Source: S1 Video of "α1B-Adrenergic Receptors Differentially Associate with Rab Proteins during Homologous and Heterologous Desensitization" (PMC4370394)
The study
The authors use HEK293 AD cells stably expressing the human α1B-adrenergic receptor tagged with red DsRed, and transfect them with Rab proteins (small GTPases that mark different endosomes) tagged with green EGFP. They ask which Rab proteins come close to the receptor when it is desensitized by its own agonist, noradrenaline (homologous), or by an unrelated stimulus, sphingosine 1-phosphate (heterologous).

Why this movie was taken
It is a continuous recording from the initial exploration, with receptor-DsRed and Rab 5-EGFP, during homologous desensitization (noradrenaline; 10 µM with 1 µM propranolol in the paper's other experiments). Only the "FRET channel" is shown, in greyscale: EGFP is excited, the DsRed laser is off, and DsRed emission is recorded. Signal suggests that the two tags are within about 10 nm, although this raw channel can include bleed-through. Confocal microscope, 60X water objective. One field, no labels, clock or scale bar; frame interval and time of agonist addition are not stated.

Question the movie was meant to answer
Where and how does the FRET-channel signal between receptor and Rab 5 behave over time during agonist exposure?

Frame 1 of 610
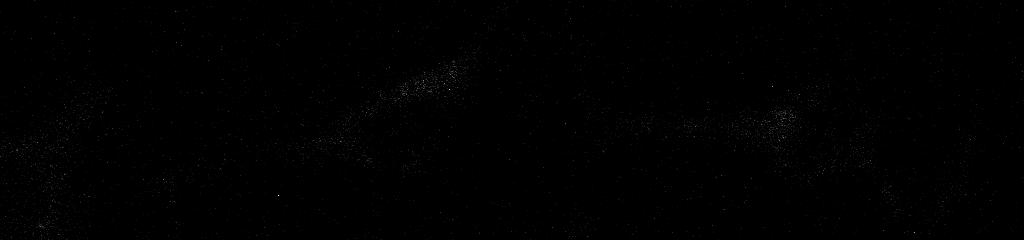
These HEK293 cells carry the α1B-adrenergic receptor, a Gq-coupled receptor that senses noradrenaline and raises cytosolic calcium through phospholipase C. In other work agonist occupancy leads to phosphorylation by GRKs and second-messenger kinases, β-arrestin binding and clathrin-mediated uptake [PMC3663791], which quiets signalling and removes receptor from the surface. Rab5, in its GTP-bound form, helps tether and fuse the incoming vesicles with early endosomes, where receptors are sorted for recycling or degradation. Rab5-EGFP should therefore transfer energy to receptor-DsRed mainly once both share the same small membranes, and the experiment asks where and when noradrenaline brings them together. Propranolol, if used here as in the paper's other experiments, blocks β-receptors so that the response runs through α1.

In this first frame the signal is weak and grainy but already organized. It is densest in a band beside the probable nucleus of the central cell and in a compact patch beside that of the right-hand cell, with faint signal along long processes of both, and the left-hand cell holds one small compact spot that stands clear of the noise. These could be Rab5 endosomes near the nucleus, some holding receptor from constitutive traffic, but EGFP bleed-through or direct excitation of DsRed would give the same pattern. There is no continuous surface outline. Since the time of agonist addition is unknown, this is a starting reference rather than a proven pre-stimulus baseline.

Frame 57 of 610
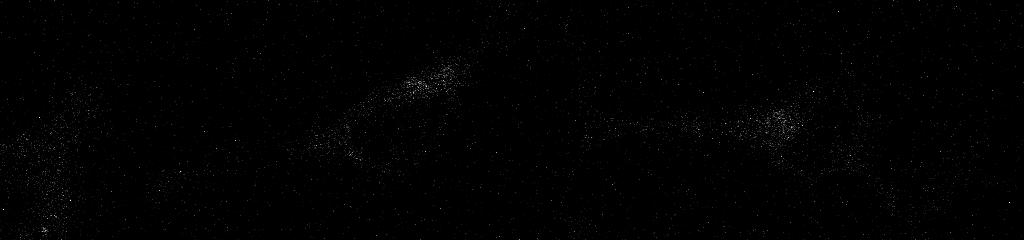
The receptor and Rab5 show no sustained coming together over this interval. The FRET-channel signal flickers several-fold from frame to frame in all the visible cells, with the cell-free speckle following, and the bright last frame is one such flash rather than the end of a climb. Averaged over tens of frames, the signal for a given background level is nearly unchanged.

What the frames share is a stable distribution. In the central cell the signal forms a dense clustered band on one side of a dark, probably nuclear, area, a thin rim around the rest of it, and a small compact cluster at the band's lower end; a faint long process runs on from there. The right-hand cell has a compact patch beside its own probable nucleus, a long process toward the central cell and a short one on the far side. The left-hand cell's compact spot persists and creeps a short way while the cell's outline holds still, as expected for a large endosome or a cluster of them. Whether receptor shares that membrane with Rab5, or Rab5-EGFP bleed-through alone makes it bright, cannot be told here. The cells themselves keep their shape.

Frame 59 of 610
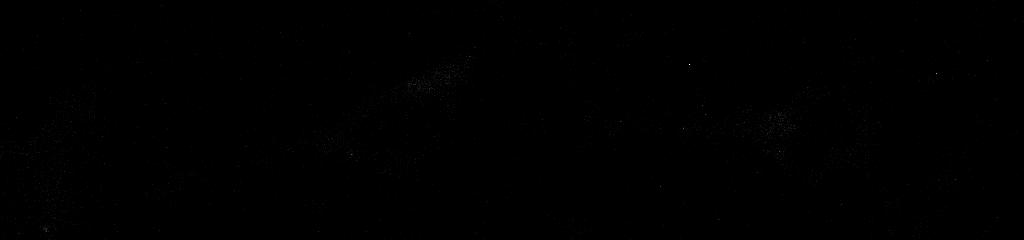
The receptor and Rab5 have probably not separated here, even though the FRET-channel signal collapses within two frames. It falls in every visible cell at once, and the speckle in the cell-free areas fades with it, which points to a change in detection, display or video encoding. Real loss of proximity would require receptor to leave Rab5 membranes by sorting or recycling, or Rab5 to be extracted from them after GTP hydrolysis. Those processes run vesicle by vesicle and would not dim the empty background.

What remains lies in the same places, faintly along the band of the central elongated cell and in the patch of the cell to its right, so there is no sign that receptor has moved to another compartment. A frame this dim keeps too little signal to say whether the smaller clusters are still there. The collapse is as abrupt as the flash that preceded it, and both belong to the same frame-to-frame flicker.

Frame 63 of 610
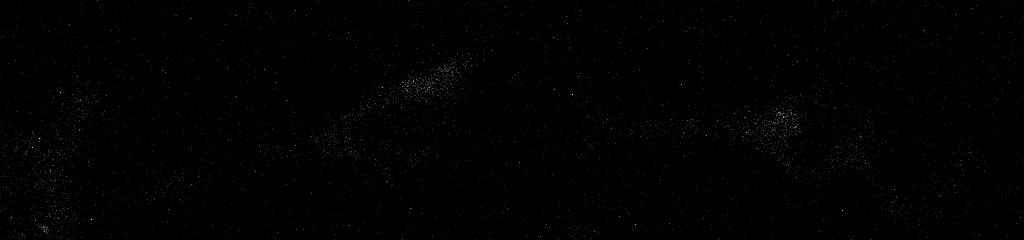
The receptor and Rab5 have probably kept much the same association throughout, because the FRET-channel signal lost by the last note returns within four frames, in the same cells and the same regions. Receptor that had truly left Rab5 membranes would have to be taken up again, or Rab5 reloaded with GTP and recruited back, vesicle by vesicle. That should not restore every cell together, nor bring back the speckle in the cell-free areas, as happens here. The drop and recovery therefore look like one fluctuation in detection or video encoding, which supports the last note's reading.

The signal again fills the band of the central elongated cell, and the cell to its right with its thin extension. The small cluster near the lower end of the central cell's band is still present when the frames of this interval are taken together, and so, more strongly, is the compact spot in the left-hand cell. Both lie where they were before the drop, so they are probably real structures such as groups of Rab5 endosomes. Brightness in this raw channel does not show that they carry receptor. Any noradrenaline-driven encounter with Rab5 remains unproven; a rise in the cells that outlasts these swings would be stronger evidence.

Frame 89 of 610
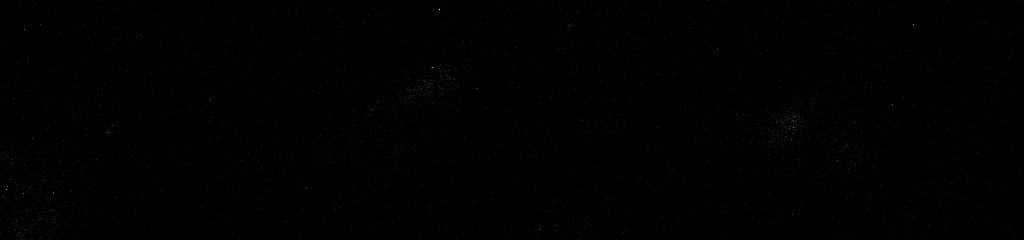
The receptor and Rab5 show no sustained coming together over this interval. For most of it the FRET-channel signal only flickers, in all the cells and with the cell-free speckle, around an unchanged distribution. Then, at about frames 87 to 89, all three cells lose their processes and thin margins together, and the cell signal falls about 30% below what the background speckle would predict. That is more than a detector swing: the focal plane has probably shifted away from the thin, flat parts of the cells.

What survives is the upper part of the central cell's band and the compact patch in the right-hand cell, both beside probable nuclei where the cells are thickest. The left-hand cell keeps only a blur at its lower part. Receptor gathering into a perinuclear compartment would not also blur the nuclear rims or erase whole processes in every cell within a couple of frames. Before the shift the left-hand cell's compact spot goes on creeping along inside a stationary outline, so one endosome-like body can be followed, though whether it holds receptor is unknown. If noradrenaline is present, it has not yet produced a lasting rise.

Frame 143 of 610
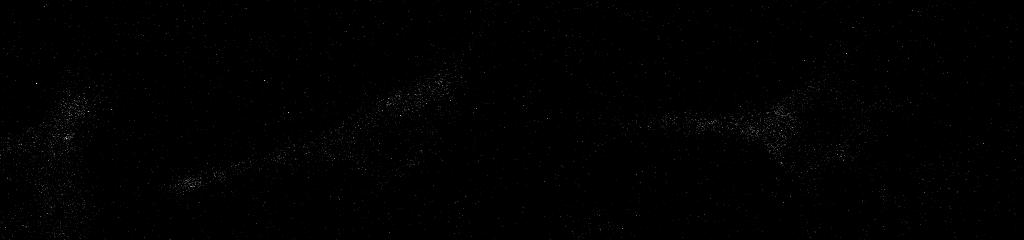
Two cells have begun to pull in their processes, and the change started while focus was poor. Up to about frame 137 only the thick parts of the cells show. Then the central cell's long process reappears with a bright tip, and at frame 141 the picture steps abruptly to another focal plane: the left-hand cell's upper lobe becomes prominent and the right-hand cell's process toward the central cell sharpens, without a matching rise in the cell-free speckle. The processes themselves are not new, since they were faintly present at the start.

What is new is where their ends lie. The central cell's tip is now about half a nuclear diameter closer to the cell body than the end of the process was earlier, and the right-hand cell's far process is also slightly shorter. Both had been stationary before focus was lost. Loss of adhesion with actomyosin contraction is the probable cause. Adding noradrenaline could have disturbed the focus and set off contraction, which would explain the shared onset, but no marker of addition confirms it. The brighter tip and a compact cluster in the left-hand cell may be endosomes or thicker cytoplasm; the new plane prevents a fair comparison of receptor-Rab5 signal with earlier frames.

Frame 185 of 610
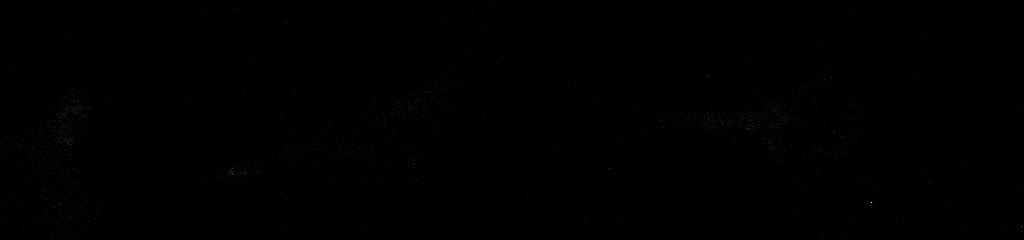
The central cell is retracting its long process. Its bright tip moves steadily toward the cell body, by more than half a nuclear diameter, while the cell's other end and the neighbouring cells stay almost in place, so stage drift does not explain it. Actomyosin contraction with loss of adhesion at the tip is the probable cause. Gq-coupled receptors can drive contraction through calcium and RhoA, but only this cell clearly moves over this interval, so ordinary motility is equally possible. The tip signal travels with the process end, which favours thick cytoplasm carrying Rab5-EGFP and receptor over a single endosome, though vesicles packed there remain possible.

The small cluster in the left-hand cell persists as a compact spot at almost the same place throughout, and another sits on the lower rim of the central cell's probable nucleus. Their small size and persistence suit groups of Rab5 endosomes, but whether they hold receptor is open, because bleed-through would make them bright too. Overall signal flickers in all cells together with the background speckle and shows no trend, so receptor and Rab5 show no lasting gain or loss of proximity.

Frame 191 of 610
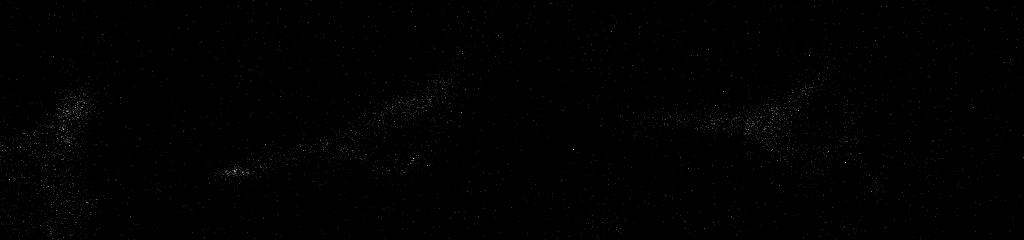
The receptor and Rab5 probably keep the same association here, because the FRET-channel signal rises, falls and rises again within six frames in all the cells together, with the cell-free speckle following. Receptor uptake and Rab5 cycling would not reverse across the whole field like this, so the bright ending is not evidence of a noradrenaline response.

The brighter moments show where the signal lies. In the central cell it forms the upper band and a fainter lower rim around a darker area, probably the nucleus, which excludes both proteins. A small cluster on that rim recurs at the same place, and the left-hand cell's cluster stays compact and distinct at its earlier position. Both could be groups of Rab5 endosomes, possibly holding receptor, though Rab5-EGFP bleed-through alone could light them up. The central cell's process tip moves in only very slightly, as expected over so few frames if its retraction continues at the earlier pace.

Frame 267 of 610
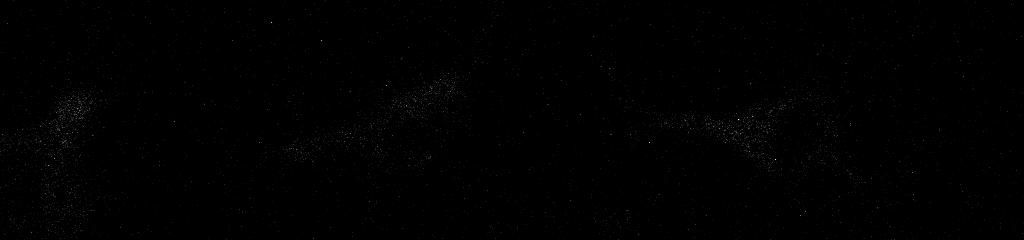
The central cell keeps retracting its process, and about twice as fast in the second half of the interval. The tip draws well in toward the cell body while the far end of the upper band stays put, so the cell is shortening from one side rather than drifting; its probable nucleus also begins to shift away from the retracting side. Actomyosin contraction with loss of adhesion remains the likely cause.

The right-hand cell is moving too. Its probable nucleus shifts toward the central cell and its far process draws in behind it, each by roughly a third of a nuclear diameter, as in a cell that pulls up its rear while it travels. The left-hand cell stays in place and keeps its compact spot, so the opposite movements of its two neighbours are not stage drift. Two cells moving together make a shared response to noradrenaline, for example through RhoA, more plausible, but ordinary motility is not excluded.

The central cell's tip loses its extra brightness as it comes in, which could reflect loosening of packed cytoplasm or vesicles, or the tip leaving the focal plane. Overall signal flickers across all cells, with no lasting gain in receptor-Rab5 proximity.

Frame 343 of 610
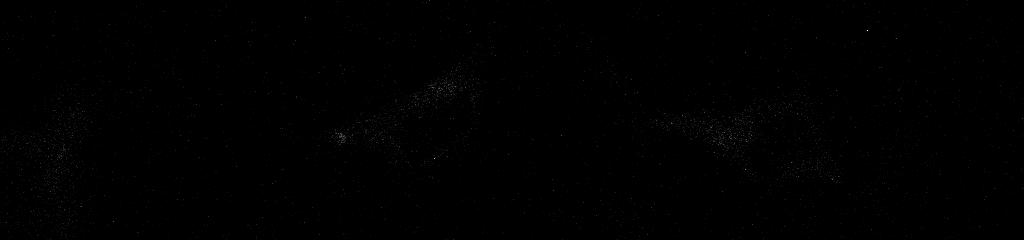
Two cells keep moving toward each other. The central cell draws its process in, quickly at first and then slowly, and its probable nucleus shifts toward the right-hand cell. The right-hand cell's probable nucleus moves the opposite way, toward the central cell, and its short far process, now ending in a compact bright spot at the lower edge, draws in behind it. Actomyosin contraction and rear release would explain both, whether as migration or as a shared response to noradrenaline. The left-hand cell stays in place.

Between frames 275 and 277 the left-hand cell's upper lobe abruptly loses its dominance, just as the central cell's tip sharpens and the nuclear rims change. The lobe returns for a moment at frame 303. Thinning or withdrawal of the lobe would not switch back and forth like this, so the focal plane has stepped. The tip's return to brightness is therefore partly refocusing. Afterwards it stays a compact knot that travels with the process end through every dim frame, as expected if retraction packs cytoplasm, membrane and perhaps Rab5 vesicles into it. The raw channel cannot separate FRET from bleed-through there, and no cell shows a lasting overall rise in receptor-Rab5 signal.

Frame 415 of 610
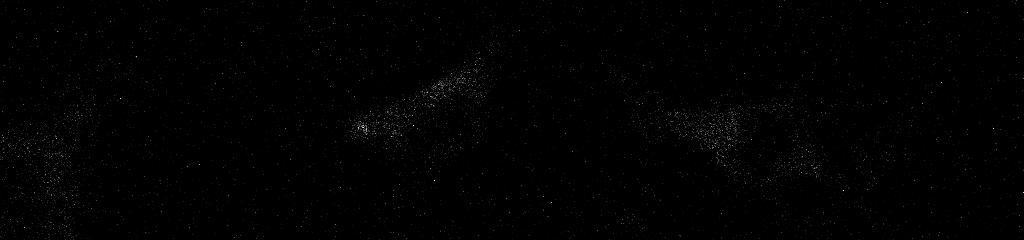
The central cell keeps shortening, now slowly and steadily: its compact tip creeps toward the cell body while the upper band stays roughly in place, and its probable nucleus shifts a little further toward the right-hand cell. The bright tip persists through the dim stretches and, by the end, sits against the broad cytoplasm at the base of the band, as expected if actomyosin contraction is packing the old process into a thicker end. Its persistence also fits clustered receptor and Rab5 vesicles, but the raw channel cannot show that it is a FRET site.

The right-hand cell moves as a whole toward the central cell: its probable nucleus and the bright spot on its short far process both shift by about a quarter of a nuclear diameter. The left-hand cell stays put and holds one compact spot at a fixed place, so this is not drift. Inward movement of a second cell makes a shared response to noradrenaline plausible, though rear release during ordinary migration would look similar.

The final brightening arrives in one step in all cells, and the cell-free speckle rises too, so it is another flicker in detection or encoding. Averaged over the interval, the receptor-Rab5 signal shows no trend.

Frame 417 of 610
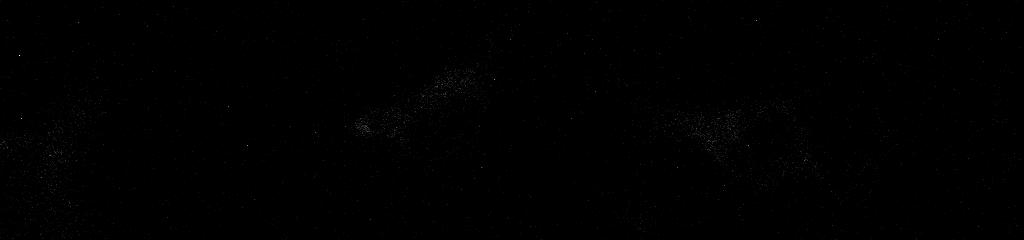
The receptor and Rab5 show no real change in association here. The brightening at the last note fails the test set for it: within a single frame the FRET-channel signal drops in all three cells together, and the cell-free speckle fades with it. Receptor sorting out of early endosomes, or Rab5 leaving their membranes, would proceed vesicle by vesicle and would not darken empty background, so a detection or encoding swing remains the likely cause.

The cells themselves hold their shape, as expected over so short a time. The central cell's compact tip and upper band, and the right-hand cell's patch beside the dark, probably nuclear, area, stay in place while fainter margins drop out. The tip remains among the densest signal even when dim, so its local enrichment is real, but thick, packed cytoplasm still explains it as well as clustered receptor and Rab5 vesicles. A noradrenaline-driven gain in proximity is still not shown.

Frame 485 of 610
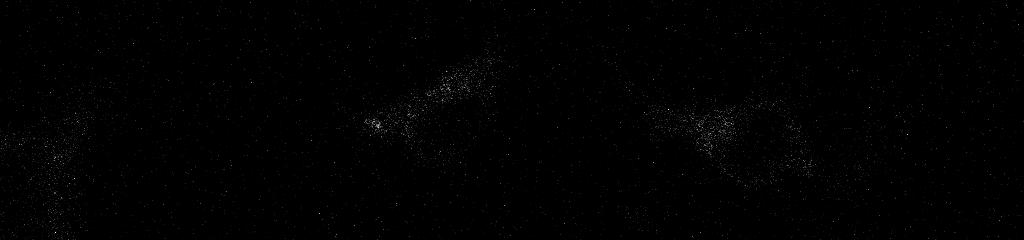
The central cell keeps pulling in its old process, slowly and steadily: its dense tip creeps a short way further toward the cell body, at about half its previous pace, while the upper band stays anchored. The tip remains compact through both bright and dim moments. That fits cytoplasm and membrane packed by actomyosin contraction, perhaps with receptor and Rab5 vesicles among them. The right-hand cell also goes on moving toward the central cell, and it too has slowed: its probable nucleus and the bright spot on its far edge shift only slightly. The left-hand cell holds its position. A shared slowing in two cells fits a common cause such as a waning contractile response to noradrenaline, but two cells are few, and finished rear release would also slow both.

The FRET-channel signal flickers in all cells together with the cell-free speckle, so the bright ending shows no gain in receptor-Rab5 proximity. Taken together, the frames show signal lining the dark, probably nuclear, areas of both cells, as expected for proteins kept out of the nucleus, and small clusters within the band, the right-hand cell's patch and the left-hand cell. These suit groups of Rab5 endosomes; whether receptor is with Rab5 in them is not shown.

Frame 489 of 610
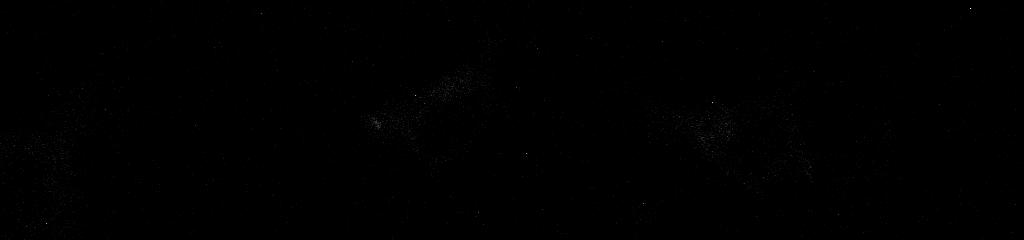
The receptor and Rab5 show no visible change in association here, and the cells hold their shape. The FRET-channel signal stays level at first, collapses within a single frame in all three cells, and has only slightly recovered by the end. The cell-free speckle fades with it, so this is another detection or encoding swing; endosomal sorting or release of Rab5 from membranes would not act on every cell and the empty background at once.

The central cell's retracted tip stays compact and in place through the drop, with the upper band and the right-hand cell's patch beside its probable nucleus also still visible. These regions keep their rank as the densest, which fits thick cytoplasm rich in Rab5-EGFP and receptor, with or without clustered vesicles. Any further retraction is too slow to see over so few frames, and a noradrenaline-driven gain in proximity remains unshown.

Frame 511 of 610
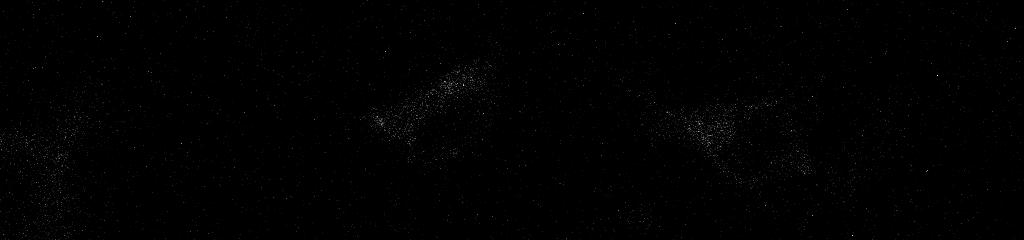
The central cell is still retracting its old process, very slowly: over this longer stretch the compact tip creeps a little further toward the cell body while the upper band stays anchored, so the stillness in my last note reflected its few frames. Continued actomyosin contraction remains the probable cause. The right-hand cell changes equally little: its far edge draws in slightly around the dark, probably nuclear, area, too small a shift over these frames to say more about a response shared between cells.

The receptor and Rab5 show no lasting gain in proximity. The FRET-channel signal brightens and falls in all three cells together, with the cell-free speckle. The upper band looks more prominent in the bright last frame, but the tip remains denser than the band, with a contrast that scatters from frame to frame and does not show cytoplasm or vesicles spreading. In the frames taken together, the tip and the left-hand cell's spot stay compact and persistent, as groups of Rab5 endosomes would, though bleed-through could account for their brightness.

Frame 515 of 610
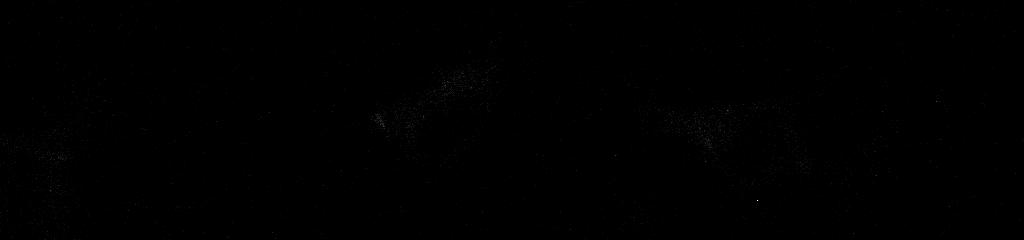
The receptor and Rab5 show no visible change in association, and the cells hold their shape. The FRET-channel signal falls sharply and then dims further, in all three cells and with the cell-free speckle, so the last brightening did not outlast the usual detection or encoding swings.

As the signal fades, the central cell's retracted tip stands out as its densest region, compact and in the same place, while the upper band thins to faint grain. The tip was also the denser of the two when the signal was bright, so the fading reveals the contrast rather than creating it. A dense tip fits thick cytoplasm rich in Rab5-EGFP and receptor, perhaps with clustered vesicles, and bleed-through could account for it. Frames this dim cannot show whether smaller endosome clusters remain. A noradrenaline-driven gain in proximity remains unshown.

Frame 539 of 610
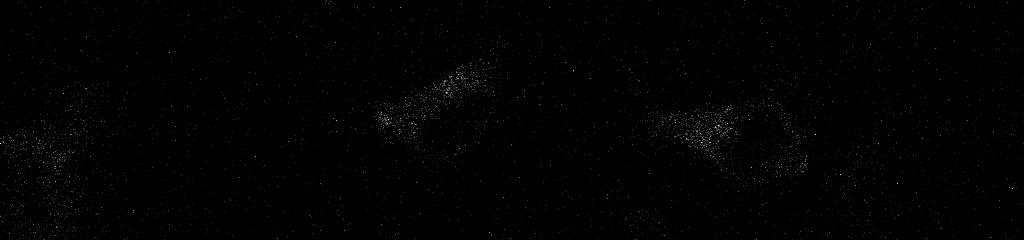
The receptor and Rab5 show no lasting change in association, and the cells nearly hold their shape. The FRET-channel signal varies in all three cells together with the cell-free speckle and flashes at the end, so this bright ending again looks like a detection or encoding swing.

The brighter moments show the right-hand cell most clearly: a thin cytoplasmic rim almost encircles its dark, probable nucleus, with a dense patch on the side facing the central cell and a bright spot on the opposite edge. Free EGFP would normally enter the nucleus, so its darkness suggests mostly intact, cytoplasmic Rab5-EGFP, though both FRET and bleed-through would look like this. The patch contains small clusters when the frames are taken together, so juxtanuclear endosomes are a reasonable guess; whether they carry receptor is unknown.

The central cell's tip creeps in only slightly, in line with its slow retraction. Its upper band is more extensive, but the tip is still roughly 1.5 to 2 times denser, as expected for a retracted process packed into a small volume.

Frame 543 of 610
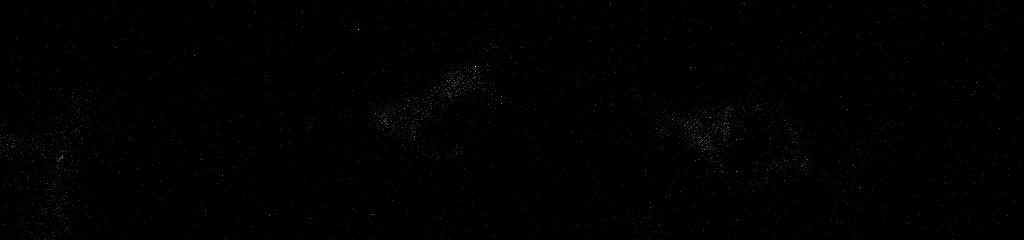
The receptor and Rab5 show no visible change in association, and the cells hold their shape. The FRET-channel signal drops in all three cells and stays low, and the cell-free speckle fades with it. The last brightening was therefore another detection or encoding swing, not receptor briefly meeting Rab5 and then being sorted away.

The central cell's retracted tip and upper band dim together, and the tip stays the denser of the two. In the right-hand cell, the patch beside the probable nucleus outlasts most of the thin rim, as expected if the patch is simply thicker cytoplasm, though clustered endosomes carrying receptor would look the same. A small bright spot in the left-hand cell is hard to separate from noise in the brightest frame, but stands out clearly at the end and in the interval as a whole, at the place where a compact spot lay earlier. It is probably a persistent body such as a large endosome or endosome cluster, with its receptor content unknown. A lasting noradrenaline-driven gain in proximity remains unshown.

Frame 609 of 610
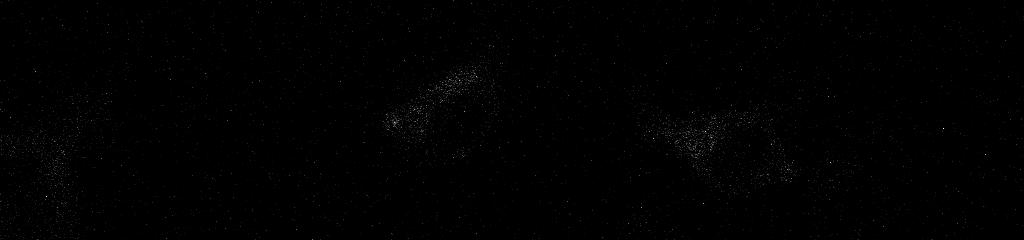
The central cell continues its slow retraction: its compact tip creeps a little further toward the cell body, probably through continued actomyosin contraction. The right-hand cell also moves slightly toward the central cell, its far rim drawing in behind the dark, probable nucleus while its near margin reaches slightly forward. The left-hand cell hardly moves, so stage drift is unlikely. The two moving cells have both become slow, as in the earlier stretches, which fits either a shared response to noradrenaline that is running down or two cells finishing their own rear release.

The receptor and Rab5 end with no demonstrable gain in proximity. The FRET-channel signal flickers in all three cells with the cell-free speckle and shows no trend. It is densest in the tip, upper band and juxtanuclear patch, and small clusters persist within these regions and in the left-hand cell, which suit Rab5 endosomes. Over the whole movie, cell signal compared at equal background differs by no more than about 10% between the first in-focus stretch and the last, so these raw signals neither establish nor exclude noradrenaline-driven receptor-Rab5 association. A bleed-through-corrected measurement with a known addition time would be needed.

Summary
The α1B-adrenergic receptor binds noradrenaline and signals through Gq. In other work, agonist-occupied receptor is phosphorylated, binds β-arrestin and is internalized; in this type of cell noradrenaline-driven uptake peaked at 30 min [PMC10707169]. Rab5-GTP then helps fuse the incoming vesicles with early endosomes, where receptor and Rab5 can come within FRET distance.

Here the signal fills the cytoplasm of three cells, spares probable nuclei, and is already clustered beside them at frame 1. Small compact spots persist in every cell once neighbouring frames are taken together. Brightness flickers up to eightfold between frames, in all cells and with the cell-free speckle, with no memory from one sampled frame to the next, so single bright or dim frames carry no biology. Focus is lost at about frames 87–89, returns in a new plane at 139–141, and steps again at 275–277.

The clearest change is in cell shape and position. All cells hold still until focus is lost. Afterwards the central cell's long process shortens by about three nuclear diameters between frames 143 and 609, and the right-hand cell moves toward the central cell while its far process draws in. Their nuclei end about one third closer together. The left-hand cell stays put. Frame interval and agonist time are unknown, so real durations cannot be given.

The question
The movie answers this only partly: it shows where the signal lies, but not how noradrenaline changes receptor-Rab5 proximity. Signal is densest in the central cell's band and process tip, in the right-hand cell's patch beside its probable nucleus, and in small clusters that persist (for example in the left-hand cell at frames 1–81 and 141–275, and on the central cell's nuclear rim). It forms no continuous surface outline. Over time no rise outlasts the shared flicker: compared at equal background, the central and right-hand cells differ by no more than about 10% between frames 1–85 and 551–609. The same comparison does detect the defocus at 89–137, as a drop of about 30%. Noradrenaline-driven association is therefore neither established nor excluded. Bleed-through, direct DsRed excitation, focus changes and the missing addition time prevent a firmer reading.

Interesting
1. Two cells start to move during the same window, between about frames 87 and 141, after holding still before it, and both slow down later. About three quarters of the central tip's movement after frame 143 occurs by frame 343. Adding noradrenaline could have disturbed the focus and triggered contraction: α1-receptors can act through Gαq and RhoA [PMC8302610], and RhoA-ROCK signalling from another receptor rounds HEK293 cells [PMC9504244]. The shared onset is fairly certain; the link to agonist is a guess. Compare vehicle, prazosin and ROCK inhibition with a marked addition time.

2. The right-hand cell's probable nucleus and dense patch travel about one nuclear diameter toward the central cell, while the left-hand cell does not follow. This is translocation rather than stage drift, though whether it is migration or contraction is open. Nuclear and membrane dyes with longer tracking would test it.

3. The left-hand cell's compact spot creeps about its own width between frames 9 and 81 inside a stationary outline, and the dense patch of the right-hand cell lies on its nucleus's advancing side and contains small clusters. Both suit Rab5 endosomes, but that they hold receptor is unproven. Image Rab5-EGFP and receptor-DsRed separately, and use acceptor photobleaching to test for FRET there and in the retracted tip.

